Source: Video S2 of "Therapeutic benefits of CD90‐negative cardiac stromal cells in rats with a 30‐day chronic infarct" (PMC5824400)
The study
The authors grow cardiac stromal cells (CSCs) from rat heart tissue explants, sort them magnetically into CD90-positive and CD90-negative fractions, and compare the fractions in culture assays and after injection into rat hearts with a 30-day infarct.

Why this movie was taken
It is part of the cardiomyocyte assay. Neonatal rat cardiomyocytes (NRCMs) were plated on fibronectin-coated chamber slides in 2% FBS medium for 3 days, then cultured with IMDM medium conditioned by CSCs; here the medium came from CD90-negative CSCs. A companion movie shows NRCMs in medium from CD90-positive CSCs. Single panel, white-light (transmitted) microscopy, no fluorescent marker, so grey levels only show cell outlines and texture. The frames carry no label, clock or scale bar; frame interval, playback speed, magnification and time in conditioned medium are not stated. The movie was identified from its caption and file order.

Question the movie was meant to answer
Do the cultured cardiomyocytes contract in this conditioned medium, and if so where in the field, how often and how regularly?

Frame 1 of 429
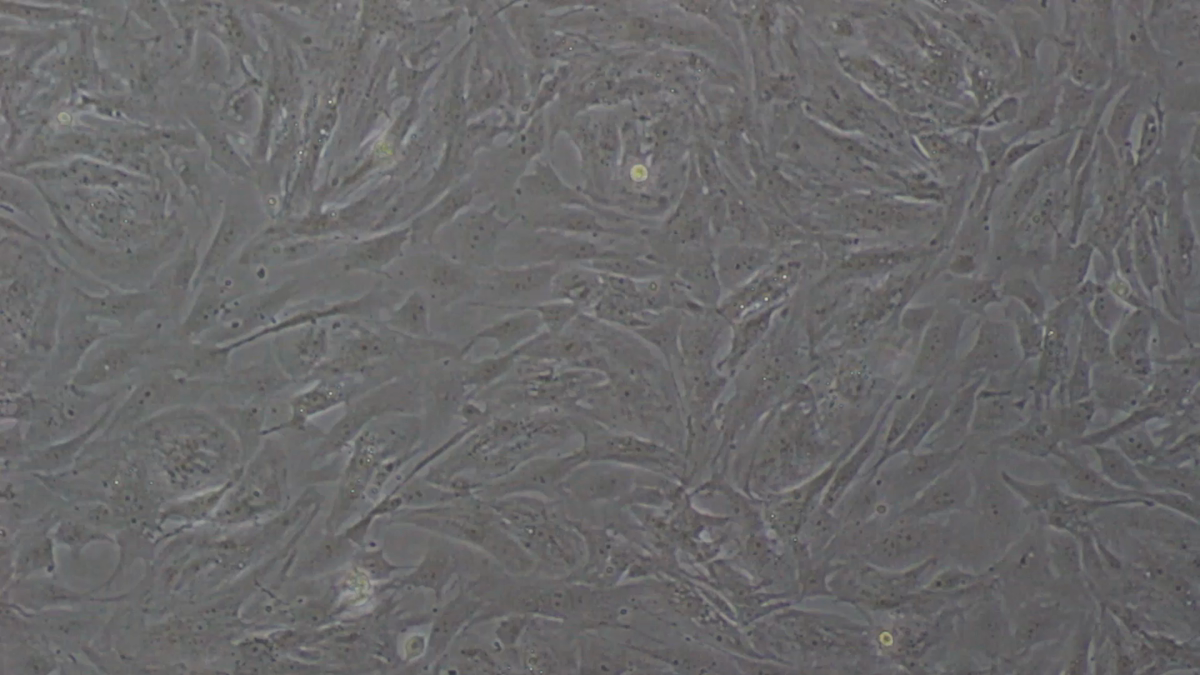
Neonatal rat heart cells have formed a living sheet here, and the experiment asks whether its cardiomyocytes beat in medium carrying whatever CD90-negative stromal cells secreted. In cultured neonatal myocytes generally, spontaneous depolarisation opens L-type calcium channels, the entering calcium releases more from the sarcoplasmic reticulum, and calcium binding to troponin lets sarcomeres shorten; SERCA and sodium-calcium exchange then clear it and the cell relaxes. Connexin gap junctions pass the depolarisation on, so well-coupled myocytes beat together, while poorly coupled ones beat as separate islands. Secreted factors could alter survival, excitability, calcium handling or coupling.

At this moment the culture is nearly confluent and well attached: spindle-shaped cells run in aligned, swirling bundles between broad, thin cells, and only a few rounded, refractile cells, probably dying or loosely attached, sit on top. The thicker, granular cells, some in compact patches such as the one in the close-up, are the likelier myocytes, and the flat or slender ones are probably cardiac fibroblasts, which usually persist in such preparations. Shape alone cannot settle identity, and sarcomeres are not resolved. One still cannot show beating; that needs repeated, reversible shortening that tugs on neighbouring cells, against this layout.

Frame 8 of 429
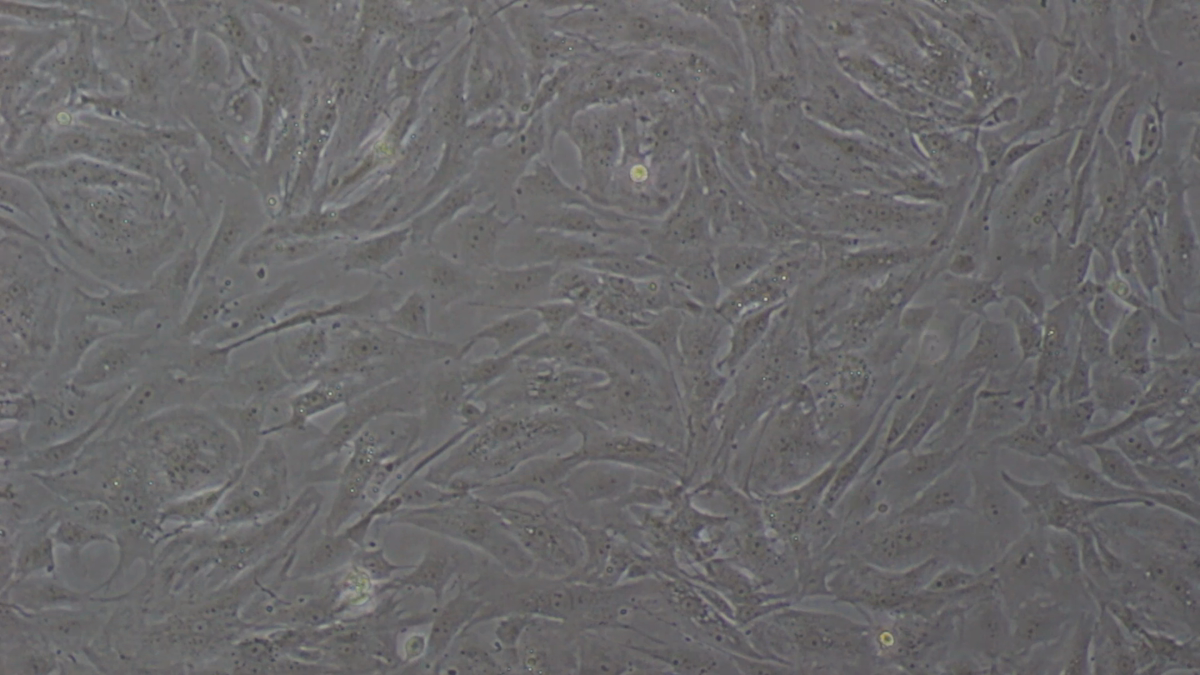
The sheet is relaxing from a contraction that was already under way when the movie opened. Within about three frames, the crowded, bright cells near the lower end of the spindle bundle slide back from their contracted position, and by frame 8 nearly all of the displacement is gone. Several other patches return with them. The strokes are tiny, less than a tenth of the round body's width, and easily missed by eye. They point different ways in different patches while the broad, pale cells stay still, so a shift of the dish or camera would not explain them. Relaxation of sarcomeres as calcium is cleared would. One relaxation shows that myocytes here can contract, but not how often or how regularly.

The much larger movement is that of a pale, round, blurred body, which drifts across the broad cells beside the compact granular patch while the borders beneath it stay put. It is probably a loose or dead cell, or debris, carried by the medium above the sheet, and its motion is not a beat.

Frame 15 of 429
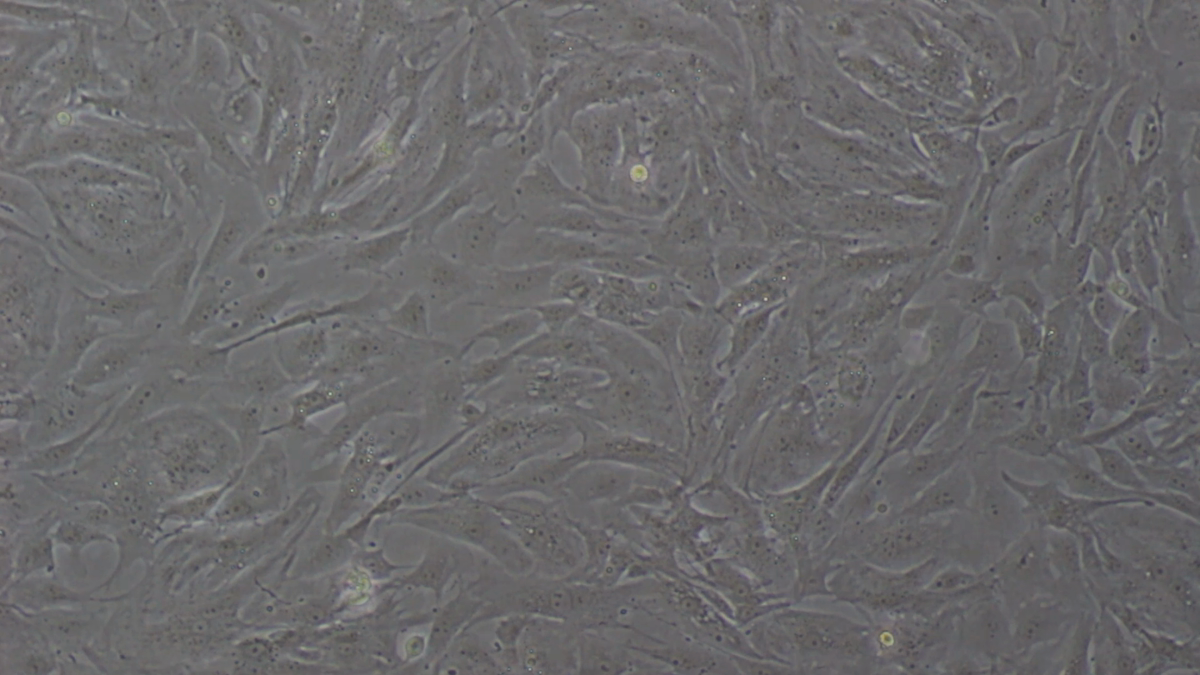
The heart cells now rest between contractions. After the relaxation just seen, the crowded bright cluster, the spindle bundle and the other moving patches hold their relaxed positions, with no shortening and no pull passed to neighbours. This fits diastole: in myocytes generally, cytosolic calcium is low at this stage and the sarcomeres stay long until the next depolarisation. Whether another contraction follows, and when, is still open, because no interval has been seen.

Only the loose round body clearly moves. It shifts slightly farther from the compact granular cell, then turns back and slides a short distance across the same broad cell. It also changes from a ring with a darker centre to a paler, more even disc, which fits a dead cell or debris tilting or changing height above the sheet. Since it moves while the cells beneath it are relaxed, medium currents are a better explanation than a twitch from below.

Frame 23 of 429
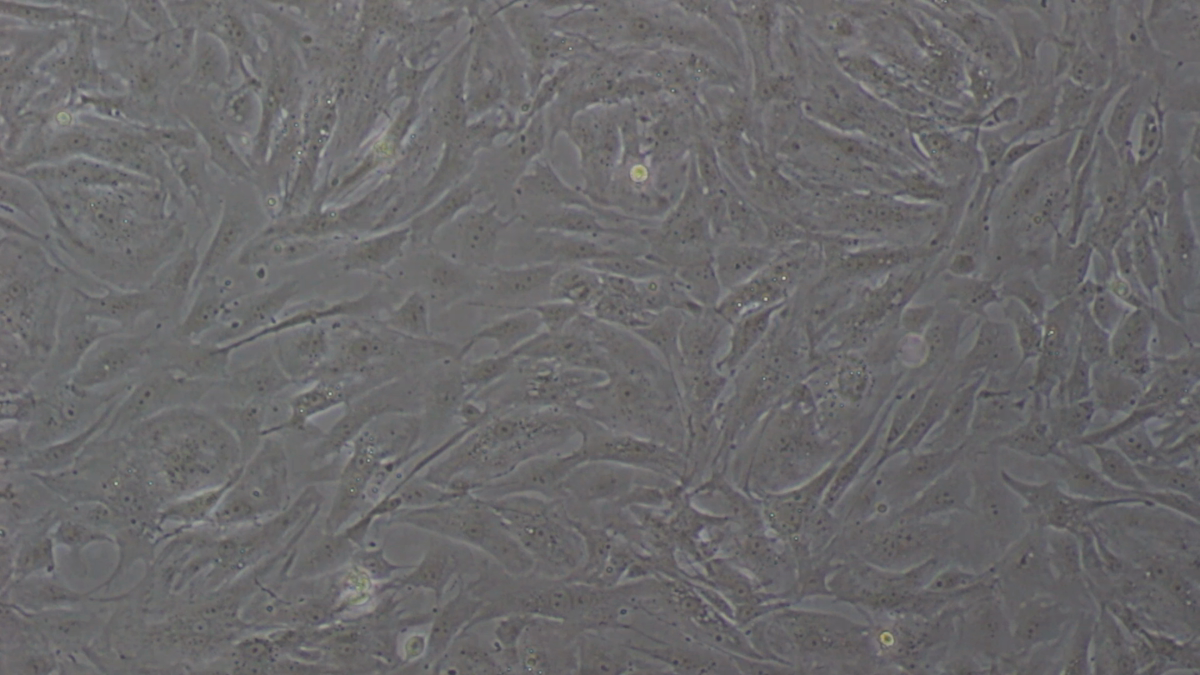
The heart cells remain at rest: the crowded bright cluster, the spindle bundle and the broad cells keep their relaxed positions, with no shortening or pull between neighbours. The pause has now lasted several times longer than the relaxation that preceded it. A long diastole is normal for spontaneously beating myocytes, because a pacemaking cell has to drift back to threshold before it fires, so this stillness does not argue against beating.

The round body stays over the same broad cell, shifting back and forth by less than its own width. Its outline is faint and incomplete at first, then becomes a full, sharp ring, which fits a sphere that rolls or changes height until more of its rim comes into focus. Because it lingers instead of being carried off, it is probably tethered or trapped at the sheet surface. It moves while the attached cells are relaxed, so medium movement is a better explanation than a contracting myocyte.

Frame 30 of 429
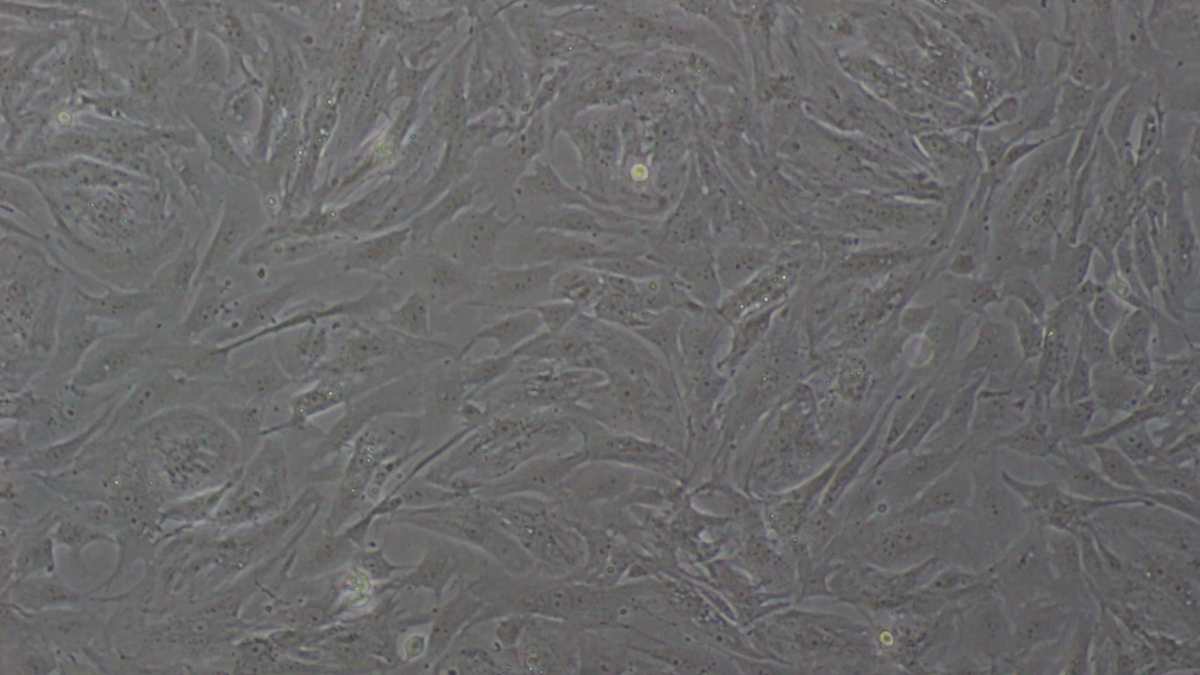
The sheet contracts. After a rest of about twenty frames, cells across much of the field start to shorten between frames 27 and 28 and are close to full shortening by frame 30. The crowded bright cluster and the lower part of the spindle bundle pull toward each other, the elongated cell with bright granules shifts along with its contents, and the radiating cells farther off move in the same two or three frames. The broad, pale cells next to them stay still. Strokes that point different ways yet start together fit active shortening in many myocytes driven by a shared depolarisation, probably through gap junctions, not a shift of the dish. The movement is only a pixel or two, less than a tenth of the round body's width. Granules look crisper as the cells shorten, perhaps because thickening cells carry them through focus.

The round body makes only a small early shift, then stays nearly still as the sheet contracts, so it does not report the beat. It is probably trapped or tethered at the sheet surface.

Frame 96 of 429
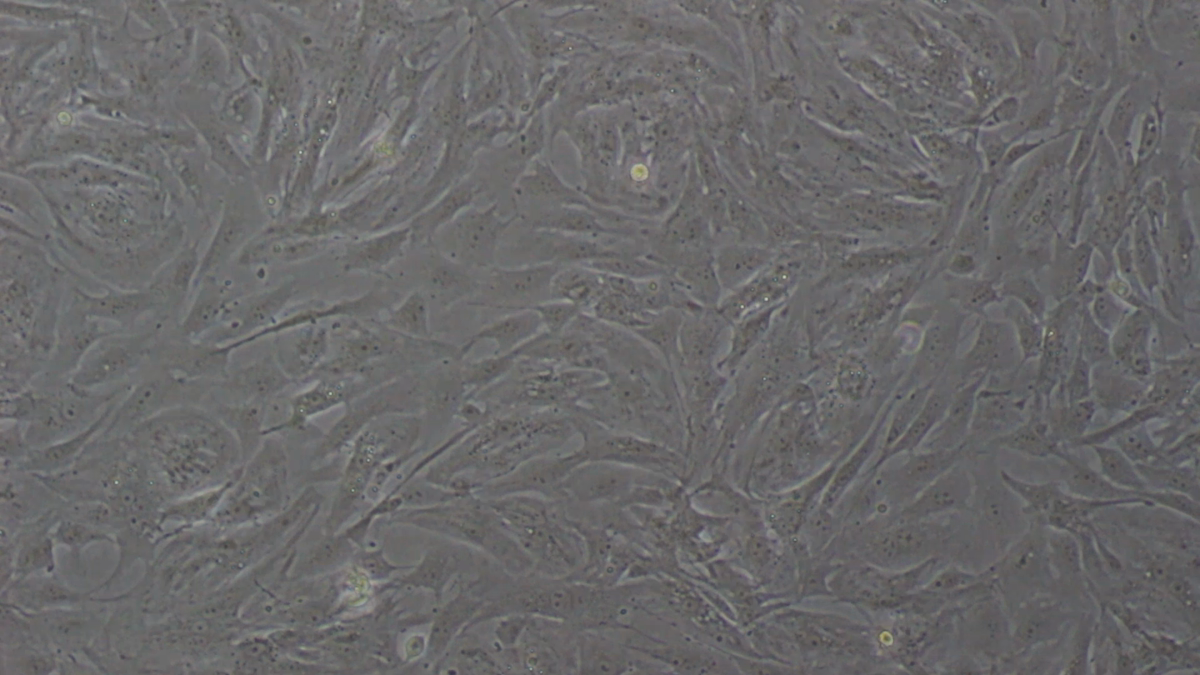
The sheet is beating repeatedly. The contraction caught at frame 30 relaxes by about frame 35-40, a second complete one rises at about frame 61 and half-relaxes near 68, and a third is at its peak at frame 96. Successive upstrokes are about 32 frames apart. Each stroke takes two or three frames to develop, lasts about seven at half height, and returns to the same resting position, the fast shortening and slower tail expected of a twitch. The crowded bright cluster moves farthest; the elongated granule-rich cell and the spindle cells follow at the same time. So some slender cells are either myocytes or firmly attached to them.

The compact granular cell, by contrast, moves at most about a quarter as far as these neighbours, and the broad cell beyond the spindles not measurably. They are probably non-contracting cells.

The round body moves about half its width along the same broad cell while rocking roughly every five frames for much of the stretch, several times faster than the beat. Medium movement probably drives it.

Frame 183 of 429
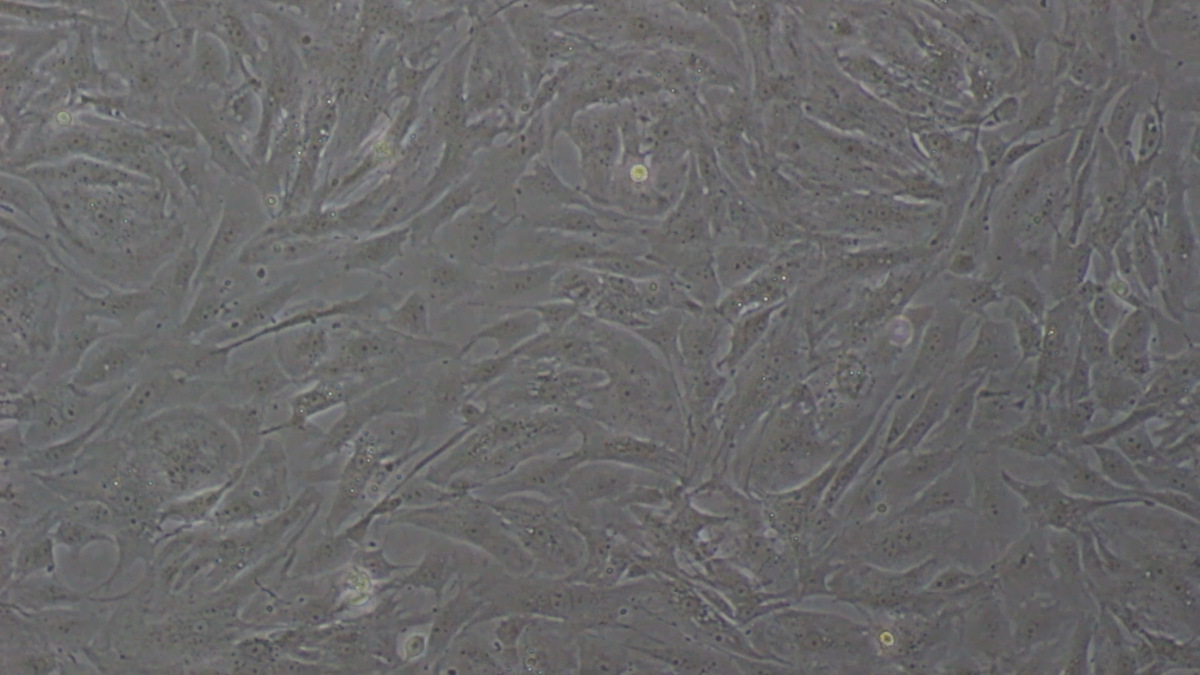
The sheet keeps a steady rhythm. The previous contraction relaxes by about frame 100, two more follow with upstrokes near frames 126 and 158, and at frame 183 the cells are back at rest. The intervals are 32-33 frames, and each stroke has much the same size and shape. Widely separated patches shorten together to within about a frame even though broad, still cells lie between them. That synchrony favours electrical coupling through the sheet over independent islands firing by chance. In other neonatal rat cultures, myofibroblasts also couple to myocytes and slow conduction (PMC7904933); any such load here is not enough to break the synchrony.

The spindle cells have not visibly migrated, so the record probably spans seconds to minutes. If the file plays at 25-30 frames per second, which is not stated, the rate would be about 47-56 beats per minute.

The round body shifts by almost half its width, rocking about every five frames. It rocks in systole and diastole alike, which fits medium movement better than a pull from the beating cells.

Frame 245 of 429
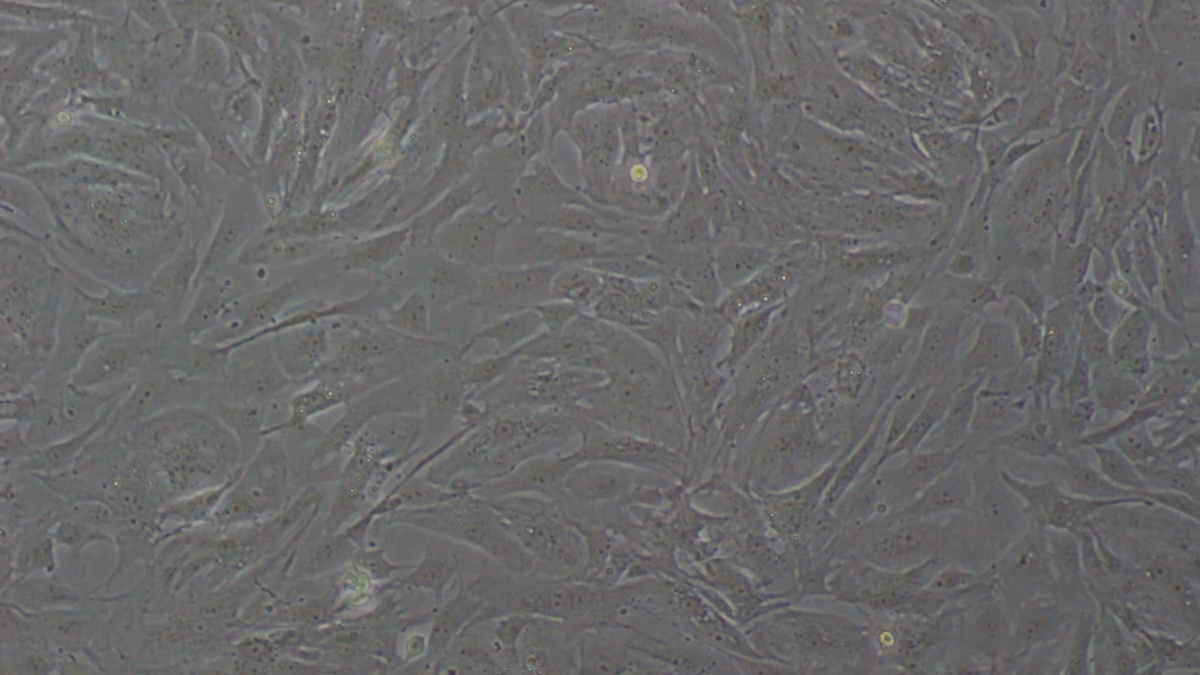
The sheet beats on regularly past the midpoint, with upstrokes near frames 190 and 222, again 32 frames apart, and it is at rest at frame 245. Shortening carries cell contents along: granules in the elongated cell and in the crowded cluster slide with the cell edges by one to two pixels and come back to the same places. Two bright, refractile cells elsewhere on the sheet ride the strokes too, by rather less than a pixel, so the force reaches cells lying on or among the myocytes. The paired bright granules in the compact granular cell keep their spacing and hardly move, and that cell is probably not shortening itself. The unchanged stroke size shows no sign of fatigue or failing calcium release, though calcium is not measured.

The round body moves a little over half its width, to the corner where the broad cell's borders meet, rocking on the way. Its rocking is several times faster than the beat and weakens for a while around frames 225-243, just after a contraction of ordinary size, so the two look unrelated.

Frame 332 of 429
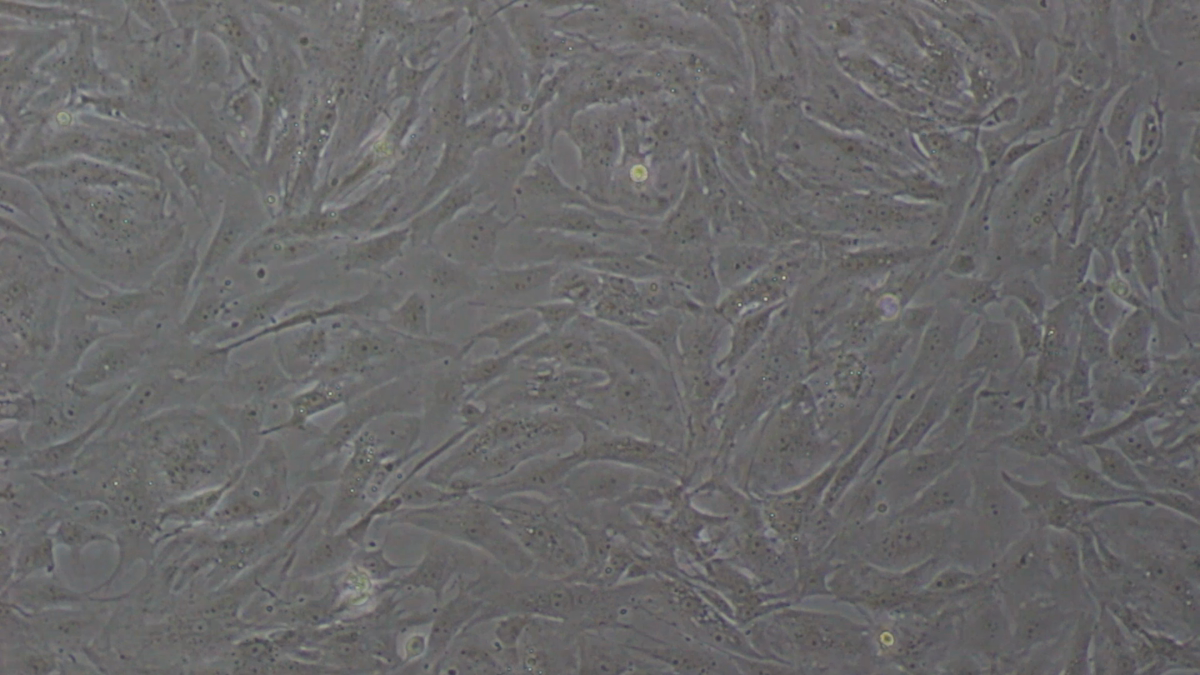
The sheet makes three more contractions, with upstrokes near frames 254, 286 and 318, each about 32 frames apart. The stroke heights agree within a few per cent, and the cells return to the same resting position each time, so neither fatigue, contracture nor loss of attachment has developed. Onsets across the field differ by less than about a frame, but the order repeats: the crowded bright cluster and the cells toward its side of the field tend to start first, and the more distant patches slightly later. This could be activation spreading out from near the cluster. The lag is shorter than the frame interval, though, and differences in local loading could also produce it.

The compact granular cell keeps its paired granules at the same spacing, and the broad cells hold their borders, so contraction remains confined to particular patches.

The round body has moved about a third of its width from the broad cells' corner. It rocks back and forth every five frames or so through both contraction and rest, which fits medium movement.

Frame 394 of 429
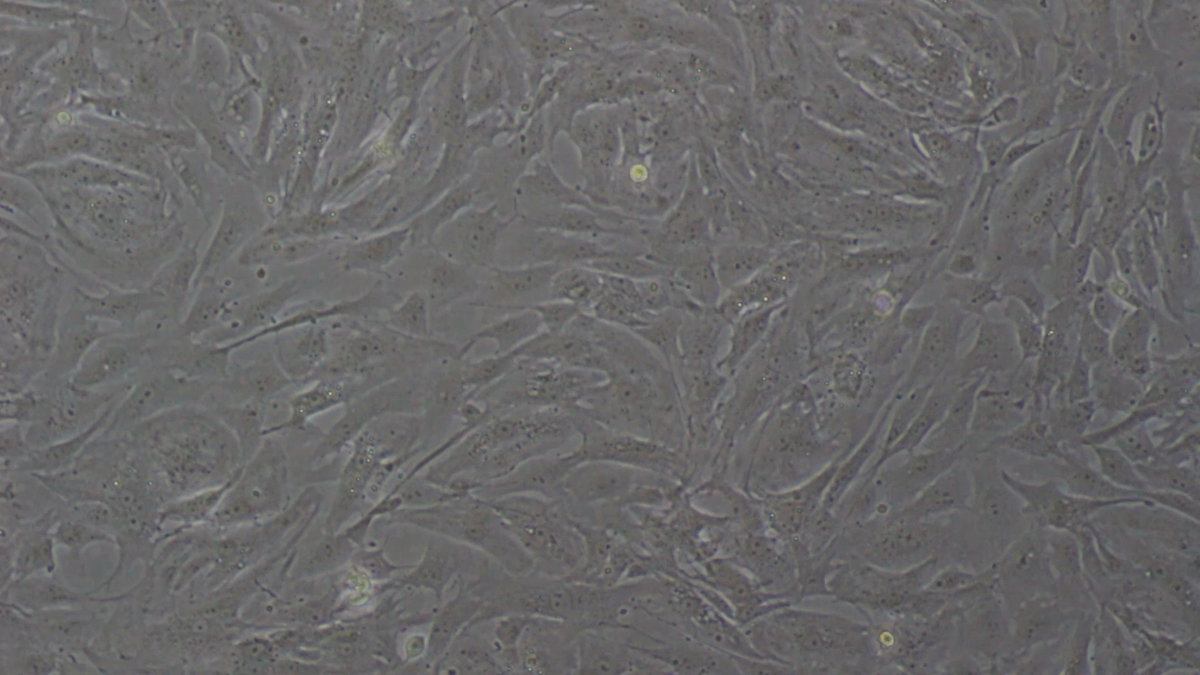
The sheet is still beating near the end of the movie, with upstrokes near frames 350 and 381, about 31.5 frames apart. The interval was 32-33 frames early on, so the rhythm has quickened by only two or three per cent, and no beat has been dropped or added. The crowded cluster, the spindle cells, the elongated granule-rich cell and the radiating cells farther away still shorten together and recover. By frame 394 they have relaxed almost completely, and a still image then looks silent. Such a constant cycle fits a single dominant pacemaking site driving a coupled network, although voltage is not recorded and the site cannot be proved.

The compact granular cell keeps its paired granules at the same spacing, and the broad cells hold their borders, still taking little or no part.

The round body slides about a quarter of its width farther. Its rocking fades from about frame 345 to 384 and then picks up, while the contractions keep their size throughout, so the body is not reporting the beat.

